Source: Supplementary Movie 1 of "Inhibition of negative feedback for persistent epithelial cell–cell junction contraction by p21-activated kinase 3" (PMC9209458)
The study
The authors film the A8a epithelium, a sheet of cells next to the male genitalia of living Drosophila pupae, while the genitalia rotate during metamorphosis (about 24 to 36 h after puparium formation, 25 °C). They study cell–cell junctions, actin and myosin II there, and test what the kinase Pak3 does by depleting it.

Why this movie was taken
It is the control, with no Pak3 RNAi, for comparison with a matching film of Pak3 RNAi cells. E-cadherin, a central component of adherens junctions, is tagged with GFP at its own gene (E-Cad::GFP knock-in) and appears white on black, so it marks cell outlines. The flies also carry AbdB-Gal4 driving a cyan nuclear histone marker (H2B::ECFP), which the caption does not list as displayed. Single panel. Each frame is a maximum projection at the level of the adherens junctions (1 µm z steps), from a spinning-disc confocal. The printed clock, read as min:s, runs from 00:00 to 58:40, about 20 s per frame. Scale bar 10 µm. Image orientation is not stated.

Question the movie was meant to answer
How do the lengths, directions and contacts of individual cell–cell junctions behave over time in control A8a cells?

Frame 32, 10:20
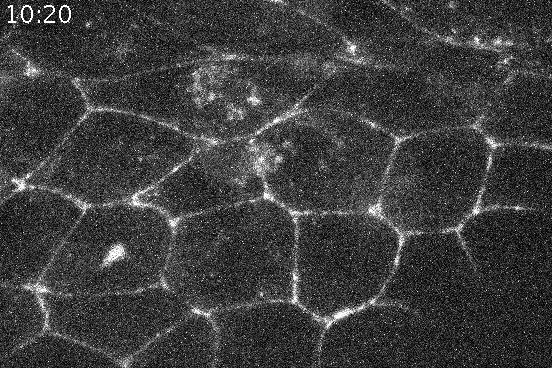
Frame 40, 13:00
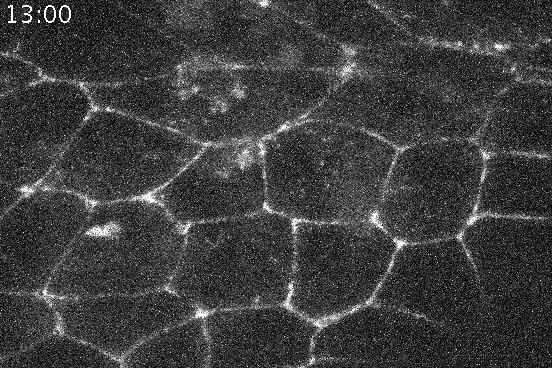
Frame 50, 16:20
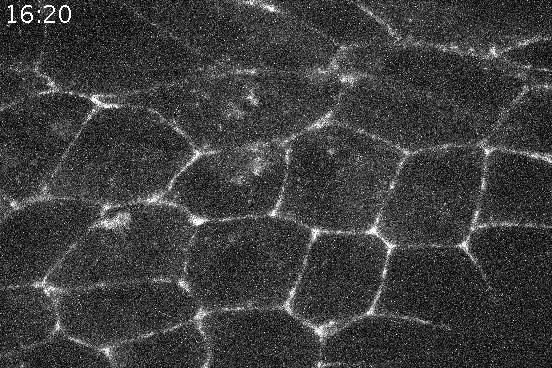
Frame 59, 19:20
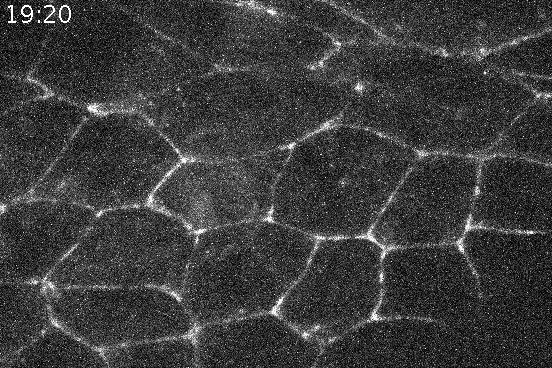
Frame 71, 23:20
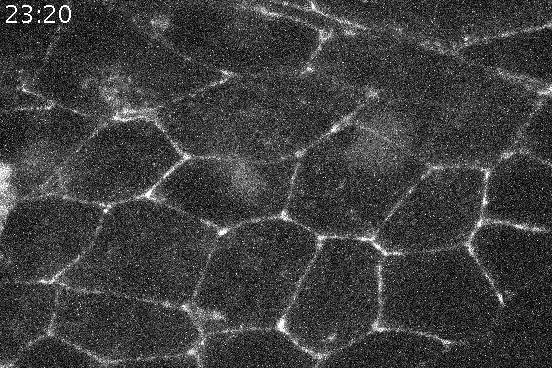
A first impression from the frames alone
One vertex appears to slide about 5–6 µm or more along a cell's perimeter: the bright border behind it is consumed while a faint border ahead of it grows. Seen: from about 10:00 to 46:40 the upper left border shrinks from roughly 10 µm to a stub. Over the same period the adjoining upper contact grows from roughly 4–5 µm to about 17 µm, by my rough reading of the sheets. Their combined length rises only modestly, mostly before 29:00, then stays nearly flat while the stub keeps shrinking. The notes treat the two as separate events, but much of the change looks like one junction being handed to another at a moving vertex. E-Cad::GFP is strong on the side being lost and weak on the side being gained, a sharp step across one vertex that lasts about half an hour. Known: independently sliding vertices have been described in other fly epithelia. Inference: an exchange here may be driven by a vertex travelling along cortex, with E-cadherin crowded behind it and diluted or newly laid down ahead.

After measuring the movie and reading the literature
One corner moves as two cell borders trade length
In one cell of a rotating fly tissue, one border shrinks from 11 to about 1 µm while its neighbour grows from 4 to 17 µm and their shared corner moves much further than the corners around it; whether that corner slides over fixed cell cortex could not be decided here, and the behaviour is already known in other fly tissues.

What could not be shown comes first. The reader proposed that a vertex travels along cell cortex. Deciding that needs marks on both borders, and the available E-cadherin spots are too few and faint: two usable spots (one per border) and two at noise level. My earlier statement that marks contradict sliding came from a tracker biased towards B; with unbiased trackers the one usable BC spot gains about equal distance from both ends by frame 103. Sliding is therefore neither shown nor excluded. No other movie was tracked.

What is seen, in 1 cell of 1 movie: the A8a sheet drives genital rotation by neighbour exchange, and here one junction (AB) shortens from 10.9 to 1.4 µm while the adjoining contact (BC) grows from 4.2 to about 17 µm. Changes are anti-correlated (-0.7 to -0.9), and the sum is nearly flat after 19 min. Between 10 and 20 min the shared vertex B departs 7.9 µm from local tissue motion, against 1.7–3.5 µm for eight other vertices, each tested the same way. Tissue stretch would have lengthened AB. After 20 min B is not exceptional; C, J and R depart more.

Several measurements weaken the hand-over. The perimeter grows about 20%, and BC gains 3–4 µm more than AB loses. An adjacent pair on the same cell is equally flat, so a flat sum is not diagnostic. In the second shrinking border measured, the ends moved about equally. Pattern coherence at frames 36–61 favours stretching or attachment to B over attachment to C, against sliding, but is weak; at 76–92 it leans the other way.

The brightness step is real but late: absent at frame 31, then 1.5–8 fold for about 25 min. BC's total signal rises with its length, and AB loses most of its total, which fits supply to a growing contact and loss from a shrinking one better than crowding and dilution. Cause is untested.

The paper shows control junctions shortening to four-way vertices; its five main figures and Supplementary Fig. 3 plot neither the adjoining border nor one-sided vertex motion. Vanderleest and colleagues already described independently sliding vertices with compensating border lengths in the germband, and Curran and colleagues a conserved total in the notum. What remains is a single A8a example of a known kind.

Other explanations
1. B slides over fixed cortex, frames 31–61 (about 25%). For: one-sided motion, anti-correlated lengths. Against: BC pattern at frames 36–61 keeps place relative to B or fractionally better than relative to C (lag 4: 0.39/0.57 vs 0.12; then 0.61/0.51 vs 0.29; lag 8: 0.19/0.42 vs -0.15; then 0.43/0.30 vs 0.07); AB pattern at 45–61, lag 8, holds to B (0.48) not A (0.09). Weak: n is 4–13 overlapping pairs, with out-of-focus haze on BC. The AB spot (frames 31–40) loses 0.8–1.1 µm from A and 1.1–1.3 from B under all three trackers: near-proportional shortening, 1 spot.
2. Late growth at C with cortex carried by B. Not established. BC spot 1 (frames 76–91): moves 2.1 from C/0.9 from B with the B-biased tracker, but 1.1–1.2/1.8–1.9 with the others; to frame 103 it is about 1.5/1.5 in all, i.e. both sides lengthen. Spots 2 and 3 (frames 123–138) have median z 0.3–1.1, not above noise; displacement from C exceeds that from B in all trackers but they cannot count. Pattern coherence conflicts: frames 76–92 favour C or fractional over B; 118–141 favour B or fractional over C.
3. Tissue strain alone (under 5%): predicts AB 11–13 and BC about 3.5 µm.
4. E-cadherin crowded behind, diluted ahead (about 10%). For: AB mean 41 to 59. Against: AB integrated signal 3938 to 826; BC integrated 1218 to 3157 as it lengthens, so BC is supplied rather than merely diluted; no step at frame 31.
5. Artefact (under 3%): even frame differences, no jump in junctions. Haze and focus may exaggerate BC's dimness.

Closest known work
Nearest, opened: PMC6037471 (Vanderleest 2018), germband: vertices of a contracting junction move independently and slide, the adjacent border grows by a compensating amount and total length is conserved (Fig. 2D–F). Same: one-sided vertex, compensating lengths. Differs: tissue and, here, a longer event and a larger net perimeter gain; its introduction says adhesion proteins are enriched on non-contracting borders, while here the contracting border is brighter.
PMC5703647 (Curran 2017, opened): pupal notum continuous neighbour exchange with total junction length maintained.
PMC4682055 (Sato 2015, opened): A8a junction shrinkage with E-Cad::GFP; no single-vertex motion in the passages read.
PMC3817131 (abstract only): junction protein total rises along elongating contacts, like BC.
PMC8887740, PMC6894751 (abstracts only): junction slippage model; Sidekick at vertices.
Left as new: one A8a example, and a 25 min E-Cad step at one vertex.

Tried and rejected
Affine strain as the cause (rejected). Constant sum as proof of sliding (rejected, DE+EA equally flat). My first spot tracking was biased towards fixed distance from B; the unbiased rerun withdrew the claim that late growth is at the C end. My first affine residuals favoured fitted vertices; replaced by leave-one-out. First kymograph carried camera fixed pattern and was redone. AB coherence in frames 31–45 uninformative (-0.32 to 0.22). AB plus BC integrated signal varies 4000–7200, too noisy for a conservation test. EA pattern in frames 31–61 holds to A rather than E (0.53–0.56 vs 0.13–0.19), so another vertex of this cell may show end growth; not followed up.

